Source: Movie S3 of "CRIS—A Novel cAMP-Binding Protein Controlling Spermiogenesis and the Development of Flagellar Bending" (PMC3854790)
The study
The authors made mice lacking Cris (exons 5-7, which encode the cyclic nucleotide-binding domain, replaced by a neomycin cassette) and compared their male germ cells and sperm with those of wild-type mice.

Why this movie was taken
It shows freely swimming wild-type and Cris-deficient sperm from the cauda epididymis under capacitating conditions (medium with BSA and bicarbonate); a companion movie shows non-capacitating conditions. Opening title card: "Capacitated sperm". The two genotypes probably follow one another, but their order is not stated; rely on any labels in the frames. Greyscale; no fluorescent marker is mentioned. The methods describe dark-field, stroboscopic illumination in a 150 µm deep chamber at 37°C, although the caption says epifluorescent microscope; 10× objective. Acquired at 60 frames per second, shown in real time. Many file frames are repeats. No scale is stated. The paper does not identify the large round bright objects.

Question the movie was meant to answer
How do wild-type and Cris-deficient sperm swim under capacitating conditions, and do they differ?

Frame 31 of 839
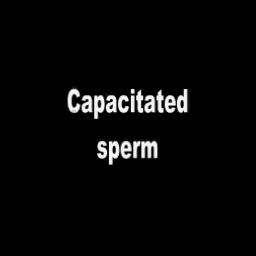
Mouse sperm from the cauda epididymis are the cells under test, each with a hooked head, a mitochondria-packed midpiece and a long flagellum. Dynein motors slide the axoneme's microtubule doublets against one another, and because sliding is restrained and alternates between sides, the flagellum bends in travelling waves that push the cell forward. From other work, bicarbonate stimulates the soluble adenylyl cyclase, the resulting cAMP activates protein kinase A and the beat quickens, while albumin draws cholesterol from the plasma membrane. Over tens of minutes this capacitates the sperm, and many hyperactivate: calcium entry through CatSper channels drives deep, asymmetric bends and vigorous, often less straight swimming.

CRIS carries a cyclic nucleotide-binding domain, so it could be a further cAMP target in this pathway, or could act earlier, while the flagellum is built in the testis. Comparing sperm with and without it asks whether swimming under capacitating conditions depends on CRIS; a defect alone would not separate those two roles.

No sperm are in view yet. The title card, "Capacitated sperm", gives only the incubation condition; it names no genotype and does not show that any individual cell has capacitated or hyperactivated.

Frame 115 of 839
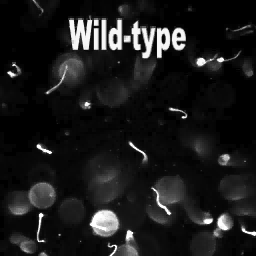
Wild-type sperm, the CRIS-containing reference, now fill the chamber, and within the few views available they already differ in activity. One sperm lying over a round body switches from a double bend to nearly straight and back to S-shaped, as expected if dynein activity alternates between sides of the axoneme and bends travel along the tail. A second sperm near the centre carries an S-shaped curve that does not change over the same views, so its curve may be fixed rather than a passing wave. Others are gently arced, and a few turn sharply near one end, as if hooked; these are seen too briefly to tell a beat from a stiff tail.

A sharp hook could be the deep, asymmetric bend of hyperactivation, but so few views show neither a repeated beat nor progress. Very short or compact cells may be pointing along the chamber's depth rather than coiled, since it is deep enough for sperm to tilt. Some sperm overlap the unidentified round bodies; whether they are attached or only passing at another depth cannot be told yet.

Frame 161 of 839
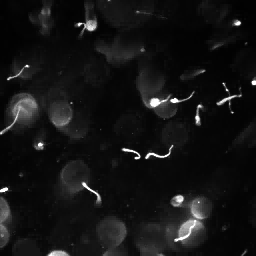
The wild-type population is mixed: some sperm beat and swim, while others are carried along without beating visibly. Several cells shift together by about the same distance while holding their bends, so bulk flow or a stage shift is moving them, not their own propulsion. They include the S-shaped cell near the centre and the nearby hooked cell, so that hook does not indicate hyperactivation. Their axonemes are probably inactive or in rigor, though the movie does not say why.

Against this drift, one sperm enters beside the passive hooked cell and gains on it by more than its own visible length. Its flagellum changes from nearly straight to two opposite bends, as dynein-driven waves would produce. Another swims against the drift across a round body and beyond it, so that overlap was passing rather than firm attachment. The upper-left sperm stays with its round body, but shared drift could explain that too. Sustained, deep asymmetric bending typical of hyperactivation is not clear yet.

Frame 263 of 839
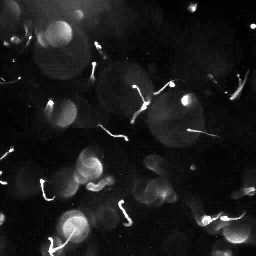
The wild-type sample still holds two functional classes: sperm whose dynein-driven beat propels them and sperm with no visible beat. The paired curved sperm, a nearly straight one and the arced sperm over a round body keep their bends and move by almost the same amount, even when the shared motion reverses sideways. Blurred bodies at other depths match it, so stage movement now seems likelier than flow, which should be slower near the chamber walls. The arced sperm stays with its body throughout; attachment is possible, but two passive objects would also move together.

Measured against these passive cells, the two-bend sperm swims past the hooked one, confirming self-propulsion, with opposite bends alternating in view after view. Later, another sperm bends its tail tip into a J, straightens, then hooks it toward the other side, and advances only slowly. Deep bends are therefore repeated but not confined to one side, so this is weak evidence for hyperactivation. The doubled outlines of some cells do not mean beating: the passive hooked sperm doubles as well, when focus shifts. Cells newly in view may simply have been panned into it.

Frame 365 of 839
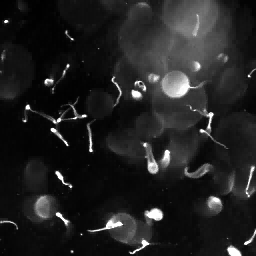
The wild-type sample shows that a beating flagellum does not always carry its sperm away. Measured against neighbours that keep their shape and move only with the stage, two sperm make steady headway. One advances head first, by nearly two visible lengths in about 30 file frames, its shallow opposite curves changing as it goes. Another swims along a nearly straight path while its tail shifts from almost straight to S-shaped. Dynein activity alternating between the axoneme's sides, with nearly balanced bends, would give such progress.

A wild-type sperm free of its neighbours does the opposite: its tail arches, rolls into a closed loop and reopens into several bends within about 15 file frames, almost without leaving its place. This is the best candidate so far for hyperactivation, in which deep, lopsided bends turn the cell instead of driving it forward, and it shows that sperm with CRIS can coil and uncoil reversibly. Beside the large bright round body, a small group also holds its place while its outline goes from C-shape to hook to crossed tails to compact loops, but there sperm stuck or tangled together, or overlapping at different depths, could look similar.

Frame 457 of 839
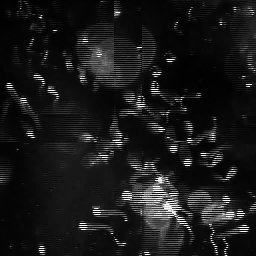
Two wild-type sperm in one field now show the contrast between beating that propels a cell and bending that does not. Against the largely passive clump beside it, one sperm advances steadily head first while its tail passes again and again from straight with a bent tip to S-shaped and back, as near-balanced dynein waves would allow. A second makes almost no headway. Its flagellum goes from a shallow S to a hook held nearly unchanged for about ten file frames, then to a hairpin that tightens into a closed loop.

That second cell is alone, with no neighbour tangled with it, and strong one-sided dynein activity, perhaps raised by calcium entry, could fold the tail this way. But the fold builds slowly and is held while its neighbour runs through several reversals, so it fits a sustained bend better than a vigorous repeated beat, and rolling in depth could exaggerate the loop.

The later broad, club-shaped sperm do not mark a change in behaviour: the round bodies keep drifting as before, so focus has moved to another depth. The final striped view is still this wild-type field, broken up by the transition, since its large sphere and club-shaped cells can be recognised.

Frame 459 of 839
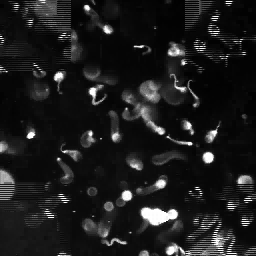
The sperm did not change behaviour in this interval: two file frames are far too short for one population to rearrange like this, so the movie has cut to another field, with remnants of the old one still mixed in. No cell can be followed across the cut. The new field carries no genotype label; it may show the Cris-deficient sperm, but that is a guess.

These sperm do have formed flagella, held in varied bends. One near the lower edge carries several alternating bends, two neighbours have curved tails hooked at the tip, another is gently arced, and one is sharply folded. Alternating dynein activity could produce such waves, but as the S-shaped passive cell showed, an inactive axoneme can hold a curve too. Bends that travel along the tail, and headway past the round bodies, would tell these apart. Broad, club-like cells are out of focus, not swollen.

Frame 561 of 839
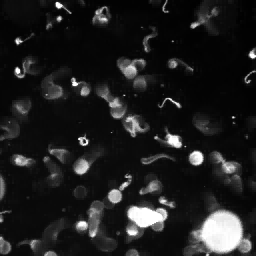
These sperm lack CRIS, as the label now confirms, yet many still beat, so the axoneme can be built and dynein can bend it without CRIS. Others are passive: the two hooked neighbours and the gently arced sperm keep their bends and their places beside the round bodies, so those hooks are fixed curves, not hyperactivation.

Among the active cells, strong bending often brings little headway. At the left margin one sperm closes its tail into a loop, straightens and loops again several times over about 75 file frames, yet stays within roughly its own visible length. Another near the small round bodies zigzags and compacts almost on the spot. Rings and C-shapes recur elsewhere.

Because the loops open again, a return stroke exists; the bend to one side is probably too deep or badly timed, so the cell turns on itself instead of moving forward, perhaps because calcium control of bend asymmetry is altered. Wild-type sperm also looped occasionally, and adhesion or tilt could mimic this, so a genotype difference is suggested, not shown.

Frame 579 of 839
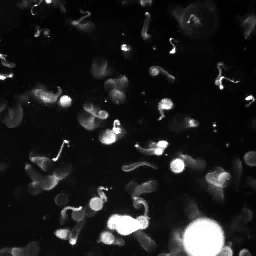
CRIS-deficient flagella fold and reopen without carrying the cells far, so the bend is reversible and the failure is in turning bending into progress. Left of centre, one sperm goes from a closed ring to an open C, compacts, then unfolds into an almost straight tail with a hooked tip. Once the stage movement shared with the passive S-curved sperm is allowed for, it has hardly moved. The ring is therefore not a fixed coil, and dynein can still switch off or act on the opposing side; an exaggerated or poorly timed bend to one side remains the likelier fault.

The defect is not a complete block, because another sperm passes from an M-shaped to a nearly straight tail and gains roughly half its visible length. Two further cells keep reshaping beside round bodies; tethering could hold those in place, but not obviously the ring-forming cell. Altered cAMP or calcium control is possible, but the movie measures neither.

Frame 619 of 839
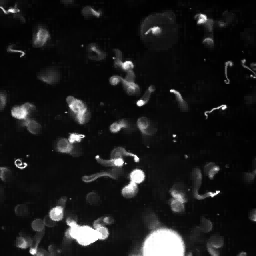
CRIS-deficient flagella alternate between bouts of extended beating and bouts of coiling. Left of centre, the ring-forming sperm keeps its tail mostly extended for nearly 30 file frames, with S-bends and repeated hooks near the tip, then arches into a U and closes into a loop that it holds until the end of this stretch. For this cell the ring is therefore an intermittent, sustained bend, not part of every stroke. Near the right margin, with no round body beside it, another works faster: it goes from a ring to nearly straight, to a second closed loop, then to an open S. Measured against the passive S-curved sperm, both have hardly moved.

Dynein is therefore active and can reverse the bend, but neither the hooked, extended beat nor the loops give much net thrust in these two cells. That would fit poor control of bend amplitude or asymmetry, through cAMP, calcium or axoneme structure; the movie cannot separate these. Heads stuck to the chamber wall could also hold them in place. The looping sperm near centre keeps station with its round body, so tethering remains likelier there. Shapes change too much between views to give beat frequency.

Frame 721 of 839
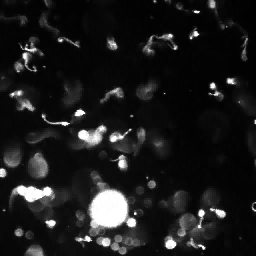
Many CRIS-deficient sperm continue to spend their beat bending on the spot, but some make real headway. Near the left margin, one goes from a ring to a hook, closes up again, then opens into a tail with several opposite bends, and its position relative to the passive arced sperm barely changes. A sperm near the right margin likewise reshapes repeatedly with only a small shift. No round body holds either cell, which weakens tethering to those bodies as a general cause, though heads stuck to glass remain possible.

A neighbour near the right margin shows both modes in one cell: it closes into a ring, opens into a long, shallowly bent tail and moves head first by about half its visible length within some eight file frames, then coils again. Another, nearer the centre, advances with S-bends and arches. Useful thrust thus comes and goes, which fits unsteady control of bend depth better than an axoneme that cannot propel.

The sperm over the large faint sphere holds its curl for about 35 file frames before compacting and reopening, but moves with the sphere and may be attached or trapped.

Normal hyperactivation also trades progress for deep bends, so the coiling cells could be stuck in an exaggerated version of it. Similar coiling without bicarbonate and albumin would instead point to a capacitation-independent defect. The late turnover of cells mainly reflects stage movement, shared by the passive sperm.

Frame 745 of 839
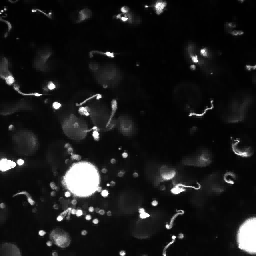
CRIS-deficient sperm show two kinds of curled tail here: a phase of a live beat and a fixed shape. Below the bright clump, one sperm goes from compact to hooked, S-shaped, compact again, nearly straight and then arched, gaining only a fraction of its visible length relative to the passive arced sperm. Dynein is bending that flagellum strongly, but successive strokes probably cancel much of the thrust.

A small ring-shaped cell near the right margin, by contrast, stays curled and moves almost exactly with the passive cells. Its flagellum may be locked or never properly straightened.

The defect also varies. A free sperm farther right changes from nearly straight to J-shaped, then through an open S to several shallow alternating bends, gaining close to its visible length. Bends on both sides can therefore still yield some thrust without CRIS. Sharper outlines late on partly reflect refocusing.

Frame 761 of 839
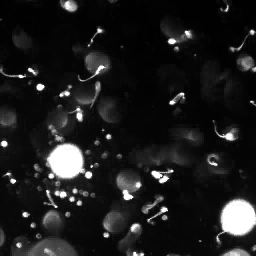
CRIS-deficient sperm differ from one another even side by side. Left of centre, one sperm travels head first past the passive club-shaped cell's surroundings, gaining close to its visible length as its tail goes from hooked to straight, then S- and J-shaped. Its axoneme still turns bends on both sides into net thrust. Just below it, another opens from a compact shape into an extended tail, folds into an arch and compacts again, yet barely leaves its place relative to the passive cells.

Efficiency also varies within one cell. The free sperm farther right, whose several shallow bends had just carried it quickly, becomes gently curved, straightens, crumples and folds into a hairpin, gaining only about half its visible length; its headway per frame is a third or so of what it was. Unsteady control of bend amplitude could cause that, although tilting in depth would also shorten a tail. The ring-shaped cell stays curled and passive, supporting a fixed shape there.

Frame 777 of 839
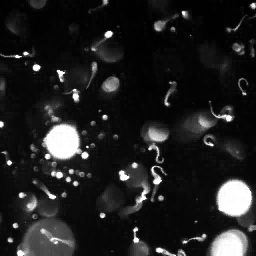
The spread among CRIS-deficient sperm persists: some cells make headway while their neighbours spend their beat folding nearly in place. The head-first swimmer left of centre pulls further from the passive club-shaped cell, gaining most of another visible length as its tail goes from J- to S-shaped, straight, strongly bent and straight again. Its thrust is thus sustained, so dynein and axoneme can still work together without CRIS, even when deep bends occur.

The free sperm farther right recovers: it reopens its hairpin into alternating bends and gains about three quarters of its visible length, most of it late in the interval. Its slow spell was therefore temporary, as unsteady control of bend depth would allow.

Near the small round body below centre, one sperm alternates between nearly straight and C-shaped with little gain, and its out-of-focus neighbour closes into a loop. The pair above them changes from overlapping shapes to a ring and a J, then to an S and an arch, though crossings make identities uncertain. Reversible but excessive folding probably wastes much of their stroke; collisions or wall contact could contribute in the crowded group. The small ring-shaped cell remains fixed.

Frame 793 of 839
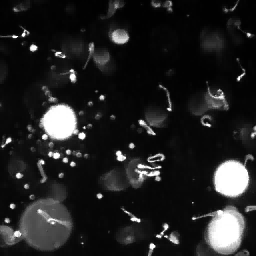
The CRIS-deficient sperm keep both outcomes, folding in place and making headway, and one cell now shows a whole cycle of the first. At lower left, among the small round bodies, a nearly straight sperm curls into a ring, tightens, reopens as a hook and straightens, yet ends almost where it began relative to the passive bodies. Dynein thus both makes and undoes the loop, while the thrust probably largely cancels over the cycle.

By contrast, the sperm above the crowded group gains close to its visible length as its tail goes from S-shaped through J- and S-shapes to a bent rod. Another advances about half its length toward the large bright body, its far end bending and restraightening. Deep bends alone therefore do not stop progress; their timing and balance may matter more.

In the crowded group, sperm cross, then lie side by side beside a closed loop; contact may constrain them, and identities are lost. The small ring-shaped cell stays fixed.

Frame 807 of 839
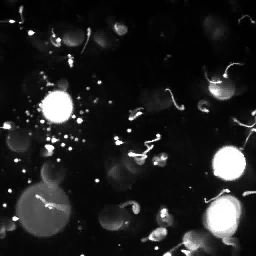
The CRIS-deficient axoneme can still sustain useful swimming in some cells, while in others the fold-and-reopen cycle repeats without progress. Right of centre, the swimmer that passed above the crowded group advances by most of another visible length relative to the passive ring-shaped cell, its tail alternating between S-shaped and nearly straight. Opposing bends of similar depth probably keep its thrust aligned. The sperm edging along the large bright body makes about half that headway, with several alternating waves and then sharp bends at both ends, so wall contact may be steering or slowing it.

At lower left, the cell that completed one ring cycle curls up again, gaining only about half its length. At upper left, a tight loop persists through several views and then opens without the cell leaving its place: dynein probably holds that bend too long before the return stroke. The loop in the crowded group also opens, so neither was a fixed coil like the passive ring.

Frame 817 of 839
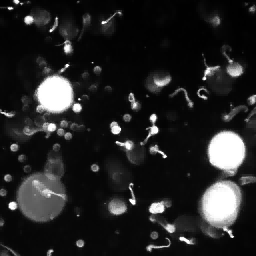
Many CRIS-deficient flagella keep folding and reopening in place, while the better swimmer keeps up its pace. Right of centre, its tail goes from S-shaped through a hook and a sharp double bend to an arch, and it gains about half its visible length relative to the passive ring in only ten file frames, the same rate as just before. Deep bends need not cost headway when they alternate, so the timing and balance of the bends probably matter more than their depth.

Below the crowded group, another sperm passes from arch to hook, compacts, closes into a loop and opens into a hooked, nearly straight tail almost where it began. Dynein bends and unbends it strongly, but thrust probably cancels. Its neighbour also unfolds and recompacts, yet stays with a round body, so tethering remains possible.

The sperm beside the large bright body advances into the gap between two such bodies, so contact did not trap it, though it is then nearly hidden. The small round bodies look enlarged because focus shifted, not because they swelled.

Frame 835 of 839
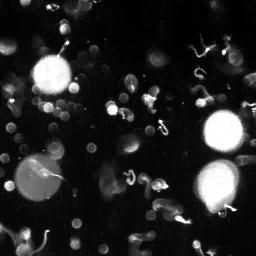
Many CRIS-deficient sperm end the movie still beating strongly for little headway. At the lower right of the crowded group, a free sperm goes from a hairpin to a U, a tail with several opposite bends, a nearly straight tail and a hairpin again, gaining no more than about half its visible length relative to the passive ring. Bends in both directions return within one cycle, so dynein switching survives; poor control of bend depth or timing probably wastes the thrust. Below, a hooked sperm curls into a ring and holds it across successive views before the loop distorts, almost without leaving its place.

The better swimmer right of centre probably passes beneath the passive ring and so keeps its headway, although crossings and defocus blur its identity. The sperm at the left bright body bends and straightens while staying beside it, and another does the same at the lower edge of the larger bright body, consistent with tethering.

CRIS thus seems needed for consistently efficient rather than basic beating, but this sample cannot separate a signalling role from faulty flagellar assembly.

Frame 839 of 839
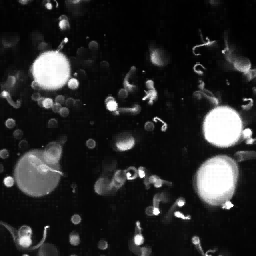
CRIS-deficient sperm end as they have been throughout: dynein keeps reshaping the flagellum, but the cells mostly stay put. The free sperm by the small round body passes from a hairpin to a nearly closed C, then to a straighter tail hooked at both ends, hardly moving relative to that body. Its main bends curve toward the same side in all these views, which fits a strongly asymmetric beat, although earlier it also bent the other way and three views cannot define a full cycle.

In the crowded group, what is probably one sperm opens from a loop into a wide hook and closes into a ring again. The small passive ring keeps its coil, so live looping and a fixed curl coexist.

The comparison favours weaker progression without CRIS. However, wild-type sperm were also mixed and nothing here was counted, and the movie cannot tell altered cAMP or calcium signalling from a flagellum built incorrectly.

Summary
Mouse sperm swim when dynein slides the axoneme's microtubules, sending bends along the flagellum; bends that alternate and balance push the cell forward. From other work, bicarbonate-driven cAMP signalling quickens the beat [PMC6679001] and CatSper calcium entry makes it more asymmetric during capacitation. After the title card (frame 31), wild-type sperm (frames 115–457) were mixed. Some kept fixed curves and moved only with the stage, others advanced steadily with shallow opposite bends, and a few folded deeply with little headway, one closing into a loop and reopening (about 293–307), perhaps from hyperactivation.

The movie cut to Cris-deficient sperm at about frame 459 (labelled from 463). Many beat vigorously, but their flagella repeatedly looped and reopened almost on the spot, through several cycles at the left margin (481–559) and again later (561–839). Some loops were brief, others were held for ten or more file frames between bouts of extended beating (579–623). Dynein can therefore bend the tail and reverse it, but much of the thrust probably cancels. A minority still progressed (645–681 and 737–821). A small passive ring kept its coil from about frame 727 to the end.

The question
The movie favours weaker progression without CRIS despite active beating. With stage movement removed, 23 of 63 short tracks of beating wild-type sperm (37%), but 15 of 120 Cris-deficient ones (13%), advanced faster than about half a visible length per 20 file frames; a stricter selection of sharp cells gave 16 of 52 and 11 of 86. The difference is not absolute: wild-type sperm also looped, both samples contained passive cells, and the best Cris-deficient swimmers came close to wild-type rates. The tracks are not independent cells, the Cris-deficient field is more crowded, and tilt and adhesion remain possible. In the companion movie without capacitation, Cris-deficient sperm also coil, and a smaller share of their tracks progress (about a quarter, against roughly half in wild type), so the defect does not appear to require capacitating conditions. The movies cannot show whether CRIS acts in cAMP or calcium signalling or in building the flagellum.

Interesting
Efficiency varies within single Cris-deficient sperm. One swimmer moved fast while its bends alternated (737–745), slowed to a third or less of that rate as it crumpled and folded (745–769), then kept a steady, intermediate pace to about frame 819. Another went from a ring to an extended, advancing beat and back to a coil (659–679). Control of bend depth may be unstable. Moderate confidence: the cells were followed continuously, but tilt could contribute. High-speed tracing of single flagella alongside calcium imaging would test it.

Live looping and a fixed coil coexist (727–839). The coil could be a structural fault, a swelling response or a dead cell; high confidence that the two behaviours differ, low confidence about cause. Viability dyes, osmotic tests and electron microscopy in both genotypes would help, as would reactivating demembranated sperm with ATP, with and without cAMP.

Some sperm stay with round bodies: a wild-type arced cell (161–263) and Cris-deficient cells at two bright bodies (817–839). Adhesion could hide swimming ability or distort the beat. Low confidence, as shared drift explains passive cases. Identifying the bodies, removing them and comparing progression would test it.

